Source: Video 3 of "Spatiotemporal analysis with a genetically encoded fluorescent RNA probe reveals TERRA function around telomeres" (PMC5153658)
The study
TERRA is a long non-coding RNA transcribed from telomeres and containing UUAGGG repeats. The authors built a genetically encoded probe in which an RNA-binding domain (mutant PUM-HD) sits between two halves of EGFP; fluorescence appears when probes bind side by side on the repeats. They use it to follow endogenous TERRA in living cells by single-particle imaging.

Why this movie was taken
Raw images of the weak probe contain out-of-focus background. Here the background is removed: spots were detected computationally in the raw videos of a living human osteosarcoma U2OS cell expressing the TERRA probe and iRFP-TRF1 (a telomere marker), then redrawn on black. Green, 200 nm Gaussian spots: TERRA. Magenta, 500 nm Gaussian spots: telomeres. Spot size is set by the drawing, not measured. Only spots within about 200 nm of the focal plane are detectable. Single panel, one nucleus, no treatment stated. 100 ms per frame, 70 frames in the file, no printed clock. Scale bar 4 µm.

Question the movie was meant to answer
Where are TERRA spots and telomeres in the nucleus, and how does each move over time?

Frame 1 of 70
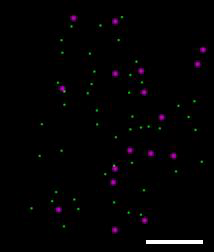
In this living U2OS nucleus, telomeres and the RNA made from them are shown together. RNA polymerase II transcribes TERRA from subtelomeric promoters into the chromosome end, so each transcript carries UUAGGG repeats. From other work, TERRA can stay at telomeres by pairing with the DNA as R-loops or through proteins such as TRF1 and TRF2, and some is released into the nucleoplasm. U2OS cells lack telomerase and maintain their telomeres by recombination (ALT), a state usually associated with abundant TERRA. Here PUM-HD probes lined up on the repeats reconstitute EGFP, while iRFP-TRF1 marks the telomeric DNA. The movie asks where the two sit and whether they move together.

At this instant the nucleus holds about 17 telomeres and over 40 TERRA spots in the focal slice, only part of what U2OS chromosomes must carry. Two telomeres have TERRA overlapping or touching them, one with a second particle close by; a few others have TERRA within about half a micrometre. Most TERRA lies well away from any detected telomere, probably as released RNA, though some may belong to telomeres out of focus. One frame cannot separate binding from chance proximity; shared motion would be stronger evidence.

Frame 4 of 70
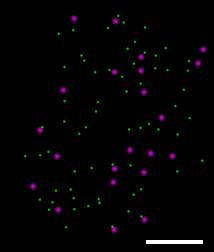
Over these 0.3 s, the telomeres barely move while TERRA shows mixed mobility, as expected if chromatin tethers chromosome ends and only some RNA is anchored. Telomeres seen throughout shift about 0.1 µm or less, though tracking error contributes. Many TERRA particles change position or come and go between frames, but a few away from detected telomeres hardly move, so being off a telomere does not mean diffusing freely.

TERRA stays within roughly half a micrometre of several telomeres, including two near the lower end of the nucleus. At the lowest telomere, a particle appears to close in from about 0.8 to 0.2 µm, if it is one particle. The TERRA overlapping a left-hand telomere at the start was gone by the next frame, so that contact was brief or the RNA left focus.

Detected telomeres rise from 17 to 22 and TERRA to over 60, probably through focus or detection rather than synthesis. Two new telomeres appear beside TERRA already present, supporting the earlier suggestion of hidden partners.

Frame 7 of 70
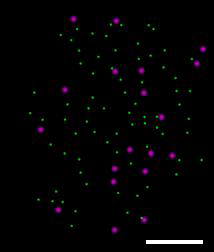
TERRA appears to keep different kinds of company with telomeres: one association lasts, while others end within a few tenths of a second. At the telomere just right of the lowest one, a TERRA particle stays within about 0.3 µm in every frame, as expected if it is tethered there, although exchange of molecules is not excluded. The particle that had closed in on the lowest telomere remains for one more frame and then disappears. At the left-edge telomere, TERRA steps outward from about 0.3 to 0.7 µm, if it is one particle, which looks like release or a passing encounter.

The telomeres again shift only about 0.1 µm. Detected ends fall from 22 to 19, probably through focus or detection. One upper telomere and its neighbouring TERRA vanish together for a frame and reappear together, consistent with a pair leaving focus, though not proof of binding. Another TERRA particle stays almost still about 0.6–0.7 µm from a telomere, perhaps held by other chromatin.

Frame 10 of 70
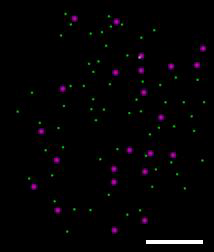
Most TERRA visits to telomeres end within a few tenths of a second, but one pairing probably persists out of sight. The upper-centre telomere, which had been visible earlier, goes undetected for three frames while a TERRA particle stays within about 0.4 µm of its place, shifting under 0.2 µm per frame; when the telomere is detected again, RNA lies about 0.1 µm from it. The RNA was probably beside that chromosome end while TRF1 was out of focus. At the telomere to its lower left, TERRA closes to about 0.15 µm, stays for two frames and is gone in the next, by release, lost focus or missed detection.

The association I called lasting, near the lowest telomere, now loosens: separation grows from 0.2 to nearly 0.8 µm, if it is one particle, so any tether was short-lived or slack. Conversely, the TERRA I described leaving the left-edge telomere lingers 0.5–0.7 µm away, weakening the case for release. Another stays nearly still between two telomeres, about 0.8 µm from each, perhaps anchored to other chromatin. Telomeres seen throughout shift under 0.2 µm.

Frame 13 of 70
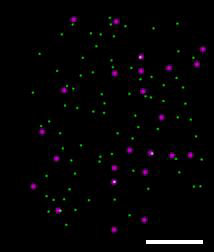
Several chromosome ends now have TERRA on them, and the upper-centre pairing holds up as a lasting association: the RNA stays within about 0.2 µm of its telomere in every frame and ends almost centred on it, as expected for tethered RNA. At a lower-right telomere, TERRA stays within about 0.4 µm but switches sides before overlapping it. That could be a loose tether, but the largest shift, about 0.75 µm in 0.1 s, could equally be a swap between particles.

Elsewhere, TERRA closes from about 0.4 to 0.15 µm on the lower-left telomere, if it is one particle, and appears on a lower-central telomere with no close predecessor, probably arriving from out of focus. Detected TERRA rises from about 60 to 80, so one or two of these four overlaps could be chance.

The TERRA lingering by the left-edge telomere stays on the same side and draws in slightly, from about 0.6 to 0.4 µm, so it now looks held near that end rather than released. The particle between two telomeres remains, drifting only about 0.2 µm, still consistent with anchoring. Telomeres move 0.2 µm or less.

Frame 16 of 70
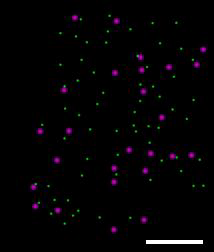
TERRA stays on or beside two chromosome ends while most of the other overlaps come apart, so the more direct contacts look partly transient. The upper-centre RNA remains within about 0.25 µm of its telomere in every frame, now over 0.6 s, supporting a tether with some slack. The left-edge RNA also holds one side, 0.35–0.5 µm from its telomere, as RNA bound to nearby chromatin might. The lower-left overlap ends within 0.1 s. The lower-right one loosens and has no TERRA within 0.75 µm by the end, by release, lost focus or missed detection. The lower-central particle, if it is one molecule, moves about 0.45 µm off and then stays between two neighbouring telomeres.

TERRA also appears beside the lower-left-edge telomere and stays about 0.25–0.4 µm away for three frames, perhaps newly captured. Below it, a telomere comes into view beside TERRA already nearby, another likely hidden partner. The particle I called anchored between two telomeres seems to drift about 0.4 µm toward the lower one, weakening that reading. Telomeres again move under 0.2 µm.

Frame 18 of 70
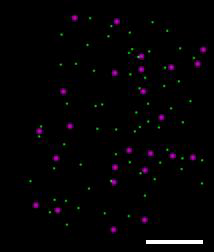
TERRA keeps exchanging partners, while the most durable pairing holds: the upper-centre RNA stays within about 0.2 µm of its telomere, now for 0.8 s, further supporting a tether. The lower-central particle, if it is one molecule, moves from between two telomeres onto the lower one, switching sides within 0.1 s, probably as a loose re-encounter rather than firm binding. The RNA I once called anchored between two telomeres creeps on to within about 0.35 µm of the lower one, so slow chromatin-linked motion now fits better than fixed anchoring.

Other contacts end. TERRA disappears from beside the lowest left-edge telomere within 0.1 s, so the suggested hidden partner was at best brief. Just above, the proposed capture loosens to about 0.65 µm before that telomere is no longer detected.

Most telomeres shift under 0.2 µm, but one on the left moves about 0.3 µm in two similar steps. Its nearest TERRA does not follow, which argues against a tight link there.

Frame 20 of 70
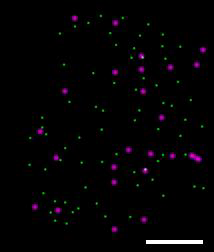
TERRA's contacts with chromosome ends keep sorting into a few that persist and many that last about one frame. The upper-centre RNA stays within about 0.2 µm of its telomere, now for 1.0 s, while crossing to its other side, which suits a tether with slack. At the left-edge telomere, TERRA also stays within about 0.35 µm throughout, though exchange between neighbouring particles is possible. By contrast, the re-encounter at the lower-central telomere ends within 0.1 s, and TERRA overlaps a telomere above and to its right for a single frame. Further right, TERRA leaves a telomere's vicinity, then one appears almost centred on it, probably a new arrival.

The slow creep toward the lower of the two upper telomeres ends: TERRA beside that telomere now shifts about 0.55 µm per frame, if it is one particle, as if freed from slow-moving chromatin, while another stays almost still between the pair.

Shared telomeres mostly shift under 0.15 µm. At the right, a second telomere appears about 0.5 µm from another, probably entering focus; one frame cannot show ALT clustering.

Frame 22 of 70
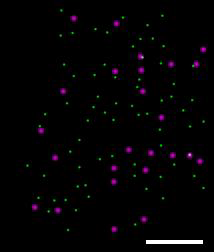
TERRA keeps turning over on chromosome ends that themselves stay put: the same 25 or so telomeres remain in the slice, so these exchanges are not caused by whole telomeres leaving focus. The upper-centre RNA stays within about 0.25 µm of its telomere, now for 1.2 s, still the best case for a tether. The arrival at the lower-central telomere shifts from centre to edge, then is gone within 0.2 s. TERRA appears beside a right-hand telomere and stays about 0.2–0.25 µm away for two frames, perhaps a new capture.

The two neighbouring telomeres at the right separate from about 0.5 to 0.85 µm, which argues against a tight ALT cluster, although overlap may have biased their first positions. TERRA then sits almost centred on the left one, with nothing closer than about 0.8 µm just before, so it probably arrived from out of focus.

The left-edge association looks looser than I said: its nearest TERRA is about 0.6 µm away before one is again seen at 0.3 µm, by slack or exchange.

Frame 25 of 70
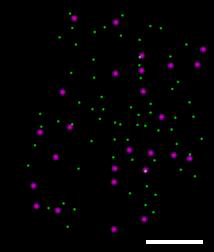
TERRA now shows a second fairly durable contact besides the upper-centre one, while other visits remain short. At the left member of the right-hand telomere pair, the RNA I described as just arrived stays within about 0.3 µm for all four frames. It hardly moves at first as the telomere shifts about 0.25 µm, so any tether has slack. The partner telomere comes back to about 0.6 µm, then is no longer detected, probably out of focus; its changing distance still gives no sign of tight ALT clustering.

The upper-centre RNA stays within about 0.25 µm of its telomere, now for 1.5 s, again switching sides. TERRA by the left-edge telomere holds 0.3–0.45 µm away on the same side, so persistence looks likelier there again.

The proposed capture on the upper-right telomere loosens to about 0.4 µm and disappears. TERRA appears on a lower-central telomere with none within a micrometre just before, and a left-side telomere appears with TERRA about 0.25 µm away, perhaps a pair entering focus.

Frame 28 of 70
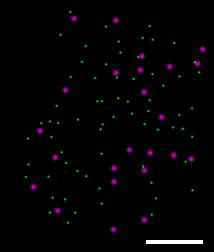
TERRA still exchanges quickly at chromosome ends that stay almost in place, but the upper-centre telomere keeps its company, now for 1.8 s. RNA is seen within about 0.3 µm there in every frame, although a second particle seems to overlap the first for one frame, so molecules could be swapping at a retained binding site. At the lower of the two nearby telomeres on the right edge, whose earlier contact had just broken, TERRA appears with no neighbour in the preceding frame, then stays within about 0.2 µm for three frames, probably a re-encounter or a new arrival from out of focus.

The durable contact at the lower-right telomere weakens: RNA and telomere step in opposite directions, opening to about 0.6 µm before returning to 0.4, which argues against a tight link. The centred lower-central visit lasts one frame. I suggested a pair entering focus on the left, but that TERRA vanished within 0.1 s while its telomere stayed detectable for two more frames, so a passing encounter now fits better.

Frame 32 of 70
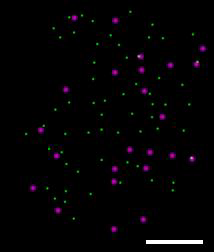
A telomere and its RNA on the lower-right side probably stay together while TRF1 is out of focus. The telomere goes undetected for three frames, but TERRA remains within about 0.3 µm of where that chromosome end had been, and when the telomere reappears, RNA lies almost centred on it. I read the earlier opening as arguing against a tight link; a slack tether now fits better, though exchange of molecules is possible.

The upper-centre telomere still has TERRA within about 0.3 µm, now for 2.2 s. Two particles flank it in one frame, so turnover at a retained site remains plausible.

Other contacts are looser. At the lower right-edge telomere the RNA opens to about 0.4–0.5 µm, then RNA is within 0.2 µm of that end again for two frames. The upper right-edge one keeps TERRA about 0.35–0.4 µm away for three frames before losing it. Left of the upper-centre pair, TERRA closes to 0.15 µm and vanishes within 0.1 s. Telomeres mostly shift under 0.2 µm.

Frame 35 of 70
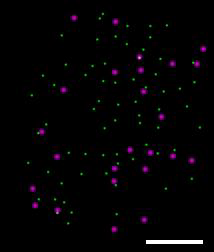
TERRA leaves one chromosome end while others keep or gain RNA, so occupancy keeps changing on telomeres that shift only about 0.2 µm or less. The lower-right telomere loses its centred RNA within 0.1 s and has none within about 0.9 µm for three frames, so the slack tether I proposed has ended or its RNA has left focus.

The upper-centre contact persists, within about 0.15 µm and now for 2.5 s. At the lower right-edge telomere, TERRA stays within 0.3 µm in every frame but changes sides, suiting slack or exchange. The left-edge telomere gains a second nearby particle for three frames, so more than one RNA may dwell there.

Just left of the emptied telomere, two particles appear beside another end. One holds at 0.35–0.45 µm, while the other, if it is one molecule, moves steadily from 0.3 to 1.05 µm toward the neighbouring telomere, as a free or weakly held transcript might. TERRA also arrives on the lower-left telomere and stays two frames.

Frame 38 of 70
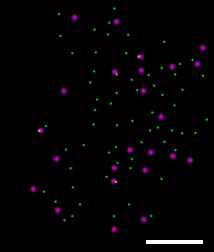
TERRA now shows its clearest multiple occupancy yet, with two RNAs dwelling by the left-edge telomere. One stays within about 0.25 µm and ends nearly centred; the other remains about 0.5 µm off on another side, continuing the presence that RNA has kept 0.3–0.6 µm from this end in nearly every frame since early in the movie. This suits more than one binding site or a long telomere, with the outer RNA perhaps on adjoining chromatin, though exchange is possible. The upper-centre contact also persists, within about 0.3 µm and now for 2.8 s. On the lower right, TERRA holds 0.4–0.45 µm from its telomere on one side, as RNA tethered to nearby chromatin might.

Other particles approach without staying. Right of centre, TERRA closes from about 0.55 to 0.2 µm on a telomere, then is 0.7 µm away, if it is one molecule. Left of the upper-centre pair, it closes from about 0.8 to 0.2 µm, perhaps a capture. The lower right-edge contact opens to about 0.65 µm and returns to 0.4, suiting slack or exchange. The emptied telomere stays unoccupied, so its contact has not resumed.

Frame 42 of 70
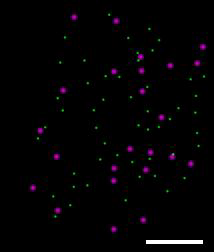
Two neighbouring chromosome ends on the lower right show TERRA engaging and disengaging. On the right one, RNA holds at about 0.45 µm for two frames, then closes to 0.1 µm or less and stays within 0.2 µm, if it is one molecule, so I now favour gradual capture over the tether to nearby chromatin I suggested. On the left one, RNA appears centred with nothing closer than about 0.9 µm just before, probably from out of focus, stays two frames, then slips to 0.2 and 0.45 µm, as weakly held RNA would.

The upper-centre contact reaches 3.2 s. It ends with two particles flanking the telomere at 0.3–0.35 µm, again suiting turnover at a retained site. At the left-edge telomere, the inner RNA slips out to nearly 0.6 µm while the outer one holds at 0.4–0.6 µm, as if held separately. The possible capture left of the upper-centre pair loosens to 0.5 µm or more.

Detected TERRA falls from about 65 to 50 while the same 24 telomeres stay in view. The raw probe signal dims steadily, so bleaching that hides faint particles explains this better than loss of RNA, and some contacts may now end that way.

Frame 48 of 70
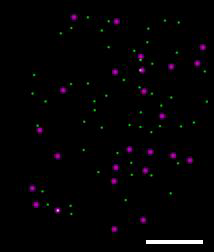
TERRA settles onto one chromosome end while several other contacts break after lasting a few tenths of a second. At the lower-left telomere, RNA closes steadily from about 0.45 µm to the centre over 0.4 s and stays there for three frames; if it is one molecule, this is the clearest case yet of gradual capture. The lower-right capture holds within about 0.15 µm for 0.4 s more, then opens to 0.35 µm and beyond 0.6 µm, so it has probably ended.

Three other telomeres, toward the right, keep TERRA within 0.3 µm for three or four frames, then all lose it in the same 0.1 s. They stay detected, so release or a slight focus change could explain this.

The upper-centre contact loosens to 0.55 µm, switches sides and returns to 0.25 µm, suiting re-encounter or exchange better than one tight tether. TERRA also reaches the telomere below it and stays for two frames. The left-edge telomere drops to one RNA, so double occupancy was temporary; that RNA reaches the centre, then sits 0.35–0.5 µm off, still close to this end.

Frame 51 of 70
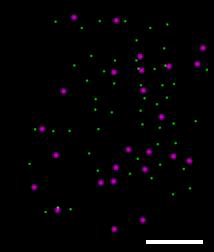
TERRA's firmest contact passes to the telomere just below the upper-centre one, where RNA keeps to the same side within about 0.25 µm in every frame, now for 0.4 s. The upper-centre end has no RNA closer than about 0.65 µm at first, then one at 0.2 µm, which opens to 0.4 µm, so its long occupancy now looks like repeated visits.

The capture I proposed at the lower-left telomere stays centred for one more frame. RNA is then seen about 0.35 µm away on one side and 0.2 µm away on another; with other particles close by, loosening cannot be separated from exchange. At the left edge, the telomere steps about 0.15 µm while its RNA hardly moves, opening the gap to 0.5 µm, so any tether is slack.

Two RNAs flank the telomere below the upper-centre pair at about 0.4 and 0.5–0.6 µm throughout, perhaps held by surrounding chromatin. A telomere enters the slice at lower centre without close TERRA, so not every hidden end brings detectable RNA.

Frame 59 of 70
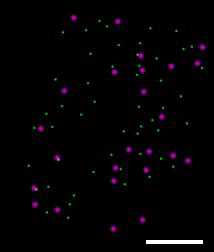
TERRA gathers on telomeres along the nucleus's left side while contacts elsewhere break or re-form. At the lower-left-edge telomere, RNA appears about 0.35 µm away, with none within a micrometre just before, and stays on the same side for the next 0.7 s. The gap narrows to under 0.2 µm, but RNA and telomere each shift only about 0.1–0.2 µm, so RNA held nearly in place beside a wavering end fits better than an inward journey. Below the left-edge telomere, RNA closes from about 0.7 to 0.15 µm in 0.3 s, too recent to call binding.

The firm contact below the upper-centre telomere lasts about 0.9 s, passing almost through the centre. It then has no RNA within 0.75 µm for one frame before RNA returns at 0.25 µm and two particles flank that end at 0.4–0.5 µm, by release, re-encounter or exchange. The upper-centre end is empty for three frames, then regains RNA at 0.2–0.4 µm, supporting repeated visits. The lower-left capture has ended, with no RNA within 0.7 µm, while the left-edge RNA holds 0.4–0.55 µm outward, perhaps on neighbouring chromatin.

One telomere leaves the slice and another enters, both without close TERRA; most telomeres shift under 0.2 µm.

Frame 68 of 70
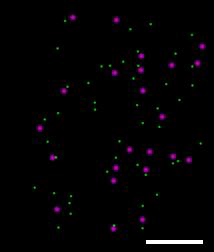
A TERRA particle at the lower-left edge outlasts its telomere, so it is probably held by something other than a tight telomeric bond. That chromosome end drifts about 0.3 µm outward and is lost from detection after 0.3 s, while RNA remains for the rest of the 0.9 s within about 0.2 µm of its starting place. It has now kept that position for 1.6 s, which fits anchoring to nearby chromatin, or a slack tether.

The left-edge telomere loses its company: RNA has stayed within about 0.7 µm in every frame since early in the movie, roughly 6 s, but disappears in one step after 0.3 s and does not return within 0.65 µm. Release, focus or bleaching could each end it.

Elsewhere RNA comes and goes. At the lowest telomere, previously empty, TERRA arrives and stays within about 0.2 µm for 0.3 s while changing sides, a likely new engagement. The upper of two lower-central telomeres keeps RNA on one side within 0.45 µm for about 0.6 s, then loses it.

The telomere below the left-edge one shifts about 0.35 µm; its RNA is gone within 0.3 s, and one is beside it again only at the end, suggesting separate visits. The upper-centre end and the one below it have TERRA within about 0.65 and 0.45 µm in every frame, supporting repeated local occupancy.

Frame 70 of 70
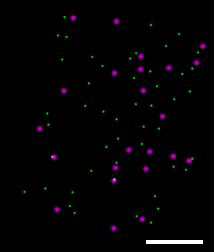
TERRA keeps turning over to the last frame on chromosome ends that stay in view: the same 23 telomeres are detected throughout. Most shift under 0.15 µm, though one at upper right moves about 0.25 µm. The lowest telomere loses its RNA within 0.1 s, so the engagement I called likely was brief. The RNA that outlasted its telomere at the lower-left edge holds for one more frame, then is no longer detected at that spot, so even this anchored particle leaves, bleaches or loses focus. RNA beside the telomere below the left-edge one opens from about 0.25 to 0.6 µm, then one lies nearly centred, as slack, re-encounter or exchange would give.

At the upper of the two lower-central telomeres, TERRA closes from about 0.7 to 0.35 µm. The lower gains RNA with none within about 0.8 µm just before, probably from out of focus.

The upper-centre end keeps TERRA near 0.4 µm on one side, but the end below goes from nearly centred RNA to none within 0.65 µm, so occupancy there breaks again. Overall, the movie favours constrained telomeres visited repeatedly by TERRA, with few lasting tethers, although focus losses, bleaching and particle swaps may shorten or prolong apparent contacts.

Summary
U2OS cells transcribe TERRA from their chromosome ends; some of the RNA stays near telomeric chromatin and some enters the nucleoplasm (PMC8213692). Over 6.9 s, the telomeres behave as tethered chromatin: ends seen in both the first and last frames finish within about 0.3 µm of where they began. TERRA is more varied. Most particles lie away from detected telomeres, and many visits to an end last only 0.1–0.4 s. Two ends keep company much longer. RNA stays within about 0.7 µm of the left-edge telomere from 0.1 to 6.1 s, usually 0.3–0.6 µm to one side, then is lost. The upper-centre telomere keeps RNA within about 0.4 µm from 0.9 to 4.1 s, after which RNA comes and goes. The end just below it holds RNA from about 4.6 to 5.5 s, then with gaps. Detected telomeres rise from 17 to about 23–25, probably through focus. Detected TERRA falls from about 65–70 to under 50, probably because the probe bleaches: the raw probe signal drops by nearly half while the telomere signal holds.

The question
The movie answers partly. Location is clear within the focal slice: telomeres are scattered through the nucleus, and TERRA occurs both beside them and, mostly, away from them (frames 1, 16, 28, 42 and 70). Telomeres move about 0.04 µm per frame, while TERRA ranges from nearly still to apparent steps of about 0.6 µm per 0.1 s. Frames 2–62 show the longest company, at the left edge; frames 10–42 the longest close contact, at the upper centre; and frames 52–69 RNA held in place while its telomere is lost from view. Binding is not established. On average three telomeres per frame have TERRA within 0.3 µm, against two if the RNA is displaced at random, and about a third or more of that excess comes from the upper-centre end alone. Without it, the left-edge end and the end below the upper-centre one, the figures are 1.9 and 1.6, so most contacts elsewhere could be chance. Focus loss, bleaching, particle swaps and a possible 0.2 s offset between the two drawn channels limit dwell times.

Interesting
Telomeres may differ in how strongly they retain TERRA. The upper-centre end had RNA within 0.3 µm in about 65% of frames, against about 10% expected by chance; most others stayed near chance. Length could matter, since TERRA elsewhere prefers long telomeres (PMC11168465), but this end is among the dimmest in the TRF1 recording, so it is either short of TRF1 or partly out of focus. Transcription or R-loops are alternatives. Confidence is moderate for the difference, low for the cause. Compare dwell times with telomere length and RNase H overexpression.

Some TERRA is held beside telomeres rather than on them. The left-edge RNA sat off-centre for about 6 s, and the paper's mobility video classes RNA there as stationary; the lower-left-edge RNA kept within about 0.2 µm of one place for 1.7 s while its telomere drifted and vanished. TERRA is also known at other genomic sites (PMC8213692), so subtelomeric or unrelated chromatin, or a hidden telomere, could hold it. Confidence is moderate that motion is restricted, low about the anchor. Three-dimensional tracking with subtelomere labels would test this.

Brief contacts fit earlier imaging of TERRA clusters from a single telomere, which met telomeres only transiently (PMC6152429). Gradual approach, as at the lower-left telomere, from 0.45 µm to the centre in 0.4 s, could be confined diffusion before capture, or different particles. Confidence is low. Faster, sparsely labelled imaging, with TRF1 or TRF2 depletion, could distinguish these.

